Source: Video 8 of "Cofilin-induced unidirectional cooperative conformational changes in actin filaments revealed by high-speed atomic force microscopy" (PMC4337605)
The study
The authors use high-speed atomic force microscopy (HS-AFM) to watch purified actin filaments in liquid while the actin-binding protein cofilin binds to them, and examine filament height, helical pitch and integrity.

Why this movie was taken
It is one of several example sequences of filaments exposed to cofilin. No cells are present: rabbit skeletal muscle actin filaments lie on a positively charged lipid bilayer on mica, in buffer with 1 mM ADP and 40 nM human cofilin 1. There is no fluorescent label; the colour scale shows surface height (0–12 nm, brighter is taller). The peaks along a filament are the highest points of each half helix, near where its two strands cross. White arrowheads, where present, mark cofilin clusters; other colours are the authors' event marks. Single panel, imaged at 2 frames/s (0.5 s per frame), 66 frames, about 33 s. No clock or scale bar is visible in the frames seen; filament polarity and time since cofilin addition are not given.

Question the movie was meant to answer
What happens to the actin filaments over time in the presence of cofilin, and where along them relative to any cofilin clusters?

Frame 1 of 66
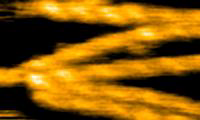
These are purified actin filaments, each two strands of subunits wound around one another, held on a charged lipid bilayer while cofilin exchanges between solution and filament. With ADP in the buffer, the filaments should be mostly ADP-actin, the form cofilin prefers. Other work shows that cofilin wedges between neighbouring subunits and binds cooperatively, so it builds clusters. Decorated stretches become thicker and overtwisted, with a half helix of roughly 27 nm instead of about 36 nm. In cells, this remodelling helps sever and recycle old filaments. The movie tests whether filaments stay intact under 40 nM cofilin, and where they fail relative to clusters.

At this moment the filaments form a connected network: several run together at a junction and fan out as branches that look continuous, apart from poorly resolved ends or edges. The uppermost filament or pair carries a row of taller peaks, which makes it a candidate for cofilin decoration, since cofilin adds height. The tall spots at the junction are more ambiguous, because filaments lying over one another would also raise the surface there. No arrowheads mark clusters yet, and the long middle branch is fairly even in height, so it is probably largely bare.

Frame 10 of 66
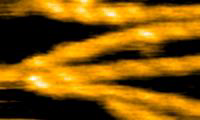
The lowest filament has lost the stretch next to the junction, probably because it was severed and the released piece left the bilayer. That stretch is still whole at frame 2 and gone at frame 3, within half a second, leaving a ragged end further along the branch. The missing length is about two bare half helices, some 25 to 30 subunits. In other work ADP-actin ends lose about two subunits per second, or up to about 17 with saturating ADF, a cofilin relative (PMC5505869), so a whole piece probably detached or swung out of reach of the tip. The end sharpens by frame 4 and then holds its place. Tip force could have helped, and a filament simply losing its grip on the lipid would look similar.

A separate rounded filament end is resolved beside and below the junction at frames 3–8, where frames 1–2 show only streaks. By frame 9 it is streaky again and closer to the junction, so it is a loosely held, mobile end.

The tall peaks at the junction survive the loss, so they probably belong to the neighbouring filaments. The new end carries no obvious tall peaks, which fits a break in bare actin, but without marked clusters its distance from cofilin is uncertain. The uppermost filament keeps its row of taller peaks without clear spreading.

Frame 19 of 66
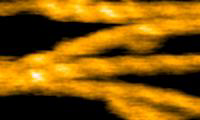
A mobile filament settles against the junction over these 4.5 s, with no new break. Its rounded end had been visible a little further down the bilayer at frames 3–8, swept upward as streaks at frames 9–10, and is resolved left of the junction by frame 11. At frame 13 it stops just short of the junction, and from about frame 15 it lies against it. The filament therefore swung in rather than grew: no actin monomer was supplied, and polymerisation would not carry an existing end sideways. In a cofilin-free sequence from the same study, filaments also slide and swing on the bilayer, so this movement needs no cofilin.

The short, low stub beside the tall peak on the upper-middle branch is more solid at frames 12–16 and streaky again by frame 17. It was already there as a ragged patch at the start, so it is probably a loosely held fragment or filament end. Its low height gives no sign of a cofilin cluster.

The severed lower end holds its position, so depolymerisation there is negligible on this timescale. Peaks on the uppermost filament brighten and dim together with the other filaments, so they give no evidence of cofilin binding or spreading.

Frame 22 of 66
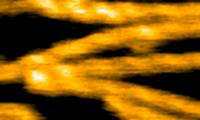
The mobile filament lets go of the junction. It still touches at frame 20; by frame 21 a gap separates them and the filament is only a streak below, and by frame 22 its rounded end lies further down the bilayer. It swung aside rather than depolymerised. This end had been free before it settled and now returns to about where it lay at frames 3–8, so loss of a side contact is far more likely than a fresh cut.

The parting exposes the blunt edge beside the tallest junction peak, the outline the junction already had before the filament arrived. In other work, severing favours boundaries between decorated and bare actin (PMC7961102), but nothing here requires a break at this peak.

The peak survives the parting, so it belongs to the filaments that remain, though overlap could still explain its height. The neighbouring filament on the left stays joined, and the earlier severed end holds its position.

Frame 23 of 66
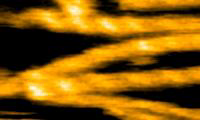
No filament visibly breaks in this half second. The network keeps its arrangement, and branches and peaks move together because the imaged area shifted, so this is not filament motion.

The shift reveals that the uppermost filament is joined or crossed by another filament from above, next to one of the peaks in its row. Overlap probably explains the extra-tall spot at that contact, but not the peaks on either side of it, which lie along the uppermost filament itself and remain possible decorated half helices. Another filament now in view at the upper right seems to end just short of this contact; the gap could be an older break, but its origin was out of view.

The tall junction peaks and the severed lower end persist, so both outlast the recent parting. The parted filament on the lower left is now only streaks at the field's edge, and the shift alone could explain its near disappearance, without further severing or detachment.

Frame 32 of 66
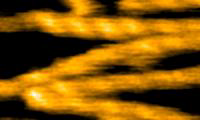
The uppermost filament probably gains cofilin at the end of its decorated row. Its fourth peak was clearly lower than the other three, apart from brief flickers, but from about frame 28 it stands nearly as tall as they do. All four sit at about three quarters of the spacing between peaks on its neighbours, as expected if cofilin has overtwisted the half helix to roughly 27 nm. The fourth already had this short spacing while it was still low. In other HS-AFM work, a bare half helix beside a cluster shortens first and then fills with cofilin, which adds 1–2 nm of height (PMC11296705), so the rise fits a cluster spreading by one half helix. Height alone cannot prove it.

The filament that meets this one from above loosens its contact. The joint thins to a low saddle from frame 28, and at frame 32 the upper piece looks like a blunt stump just touching its neighbour. The filament beneath stays intact, so this is probably a mobile end losing its hold rather than clean severing. The tall spot at the contact fades as it loosens.

The junction's tall peak and blunt edge persist, with no visible new break.

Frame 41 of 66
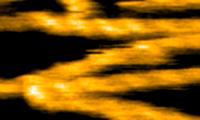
The middle branch starts to change beside its tall peak near the junction. Through frame 36 the next peak along was low and about a full bare half helix away. From frames 37–38 it moves closer, to roughly 26 nm if a bare half helix is 36 nm, and becomes somewhat taller. The following peaks stay where they were. Other HS-AFM work finds that a half helix next to a cofilin cluster, on its pointed-end side, overtwists before cofilin fills it (PMC11296705), so this may be the edge of a cluster preparing to grow away from the junction. Crowding near the junction keeps this tentative.

The uppermost filament keeps its four closely spaced peaks, with the fourth still raised, and no fifth joins them. It stays continuous, so cofilin binding and severing are not tightly coupled here. The filament from above re-forms its contact and looks almost joined by frames 38–40, which favours a mobile contact over a fresh cut.

At frame 41 the upper-middle branch becomes ragged just left of its tall peak, with its edge displaced toward the branch below. The filament probably shifted or lost grip on the lipid during the scan; one frame cannot establish damage. Its faint peaks keep the wide spacing of bare actin, and no filament clearly breaks over these 4.5 s.

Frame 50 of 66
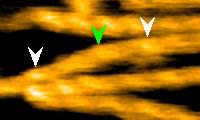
The upper-middle filament holds together over these 4.5 s, and the authors now mark two cofilin clusters on it. Its ragged stretch is smooth again by frame 43, so the disturbance at frame 41 was transient, not lasting damage. The marked peak where this filament enters the junction is not new: it has flickered there since the start without a lasting gain in height. The outer marked peak is also long-standing. Neither cluster visibly spreads, and the faint peaks between them keep the wide spacing of bare actin.

Their third arrowhead points to the stretch between the clusters, roughly one to two bare half helices from either peak. It is the kind of mark this study uses for severing in bare zones, rather than inside a cluster or in the half helix directly beside one. The filament is still continuous there. If it fails, the break would lie away from a cluster edge.

The middle branch keeps its shortened half helix next to the junction, and the peak at its far side stays only moderately tall, as expected of actin that is overtwisted but not yet fully decorated. The uppermost filament keeps four peaks, with the fourth as tall as the others at frames 47–49, which supports lasting gain of cofilin there despite the flicker. The contact from above thins briefly at frame 46 and re-forms.

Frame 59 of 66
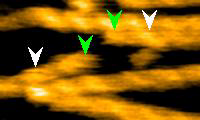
The upper-middle filament is severed within half a second. It is continuous through frame 56, but by frame 57 it has two facing ends at the site the authors had flagged. The outer piece swings up against the uppermost filament while the inner piece stays anchored at the junction, so this is a clean break and not the loss of grip suspected at frame 41.

The break falls between the two marked clusters, about 1.3 bare half helices from the outer peak and nearly two from the inner one. Peaks across this stretch kept the spacing and low height of bare actin until the break, so there was no visible overtwist or decoration where it failed. The outer cluster's peak stands out more at frames 51–56 and then travels with its piece. Sparse, short-lived cofilin may have weakened the lattice unseen, strain from a cluster may reach further than its height shows, or tip force may have contributed.

The inner end looks streaky, probably because it is mobile, and neither piece shortens clearly by frame 59. The low stub stays behind, so it was probably a separate fragment. The middle branch still holds its shortened half helix, and the uppermost filament remains unbroken.

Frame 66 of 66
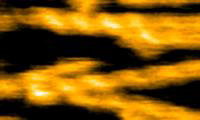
The middle branch completes what looks like growth of a cofilin cluster by one half helix. The peak at the far side of its shortened half helix rises at frame 60 and from frame 63 is as tall as the peak nearer the junction, with the close spacing of the uppermost row. Peaks further along keep bare spacing. The half helix had been short for about 11 s before it became tall. This is the order seen in other HS-AFM work, where filling lagged shortening by about 3 s in one example at a higher 300 nM cofilin (PMC11296705). Filaments crowd there, so height from overlap is not excluded.

The severed filament stays in two pieces, with no annealing over these 3.5 s. The inner piece keeps its length. The outer piece's end recedes by about 14 nm between frames 59 and 63, taking a bare half helix as 36 nm, and then holds. Losing about five subunits in that time is within reach of an ADP-actin barbed end (PMC5505869), but shedding a short fragment or bending against the neighbour would look similar. Its cluster peak persists, so cofilin probably outlasts the cut there.

The low stub bridges the gap around frames 61–63, then parts from the middle branch and appears to join the outer piece. The uppermost filament ends unbroken with four peaks, so clusters need not sever within this window.

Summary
Cofilin binds ADP-actin cooperatively, and other work shows that it thickens and overtwists the filament, straining the lattice until it can sever. Here, filaments held on a lipid bilayer shifted, gained cofilin and broke over about 33 s. The lowest filament lost a stretch beside the junction by 1 s. A mobile filament end swung in against the junction by about 7 s and swung back out at 10 s. The filament meeting the uppermost one from above loosened from about 14 s and joined again by 19 s, also without a clear cut. The uppermost filament's row of closely spaced peaks gained height at its fourth peak from about 14 s and never broke. On the middle filament, the half helix beside a tall peak shortened at about 18 s and its far peak became tall from about 30 s, as expected for a cluster growing by one half helix. The upper-middle filament was disturbed at 20 s, recovered, and was severed at 28 s between two marked cofilin clusters. The outer piece swung against its neighbour and the inner piece stayed anchored. The cut did not rejoin by the end.

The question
Filaments can sever in the presence of cofilin, and the clearest break lies in a bare zone between clusters, not in a cluster or directly beside one. The upper-middle filament is continuous through frame 56 and has two facing ends by frame 57. The site is about 1.3 bare half helices from the outer marked peak and nearly two from the inner. Peaks there kept bare spacing and height until the break, and the authors' mark is the kind they use for bare-zone severing. Sparse cofilin could still be there unseen. The movie answers partly: this is one clear event, and tip force could contribute. In the cofilin-free sequence of the same study, filaments slide and swing but I saw none break, though that buffer contained ATP rather than ADP. The loss by frame 3 may be severing or detachment. The parting at frames 20–22 is very probably release, because that end was already free.

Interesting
1. The uppermost filament keeps four peaks, at about three quarters of the spacing on its neighbours, without breaking. A continuous decorated stretch may be mechanically stable; the same study labels fully decorated filaments at 1 µM cofilin as showing no severing. I am moderately sure; survival times at several cofilin concentrations would test it.

2. The middle filament may show cluster growth in two steps: a half helix shortens from near bare length by roughly a quarter at frames 37–38, and its far peak matches the decorated one only about 11 s later. Other HS-AFM work reports this order on the pointed-end side of clusters (PMC11296705), so growth here probably points away from the junction. Crowding keeps my confidence moderate; marking polarity with myosin heads on isolated filaments would tell.

3. The filament that severs is briefly ragged near its outer cluster about 8 s earlier, and that cluster's peak stands out more in the last 3 s. The stretch that fails shows no overtwist, so any weakening by cofilin there is invisible in height and pitch. That cofilin acts beyond the visible cluster is a guess from one filament; many pre-break traces, compared with cofilin-free filaments at varied tip force, would test it.

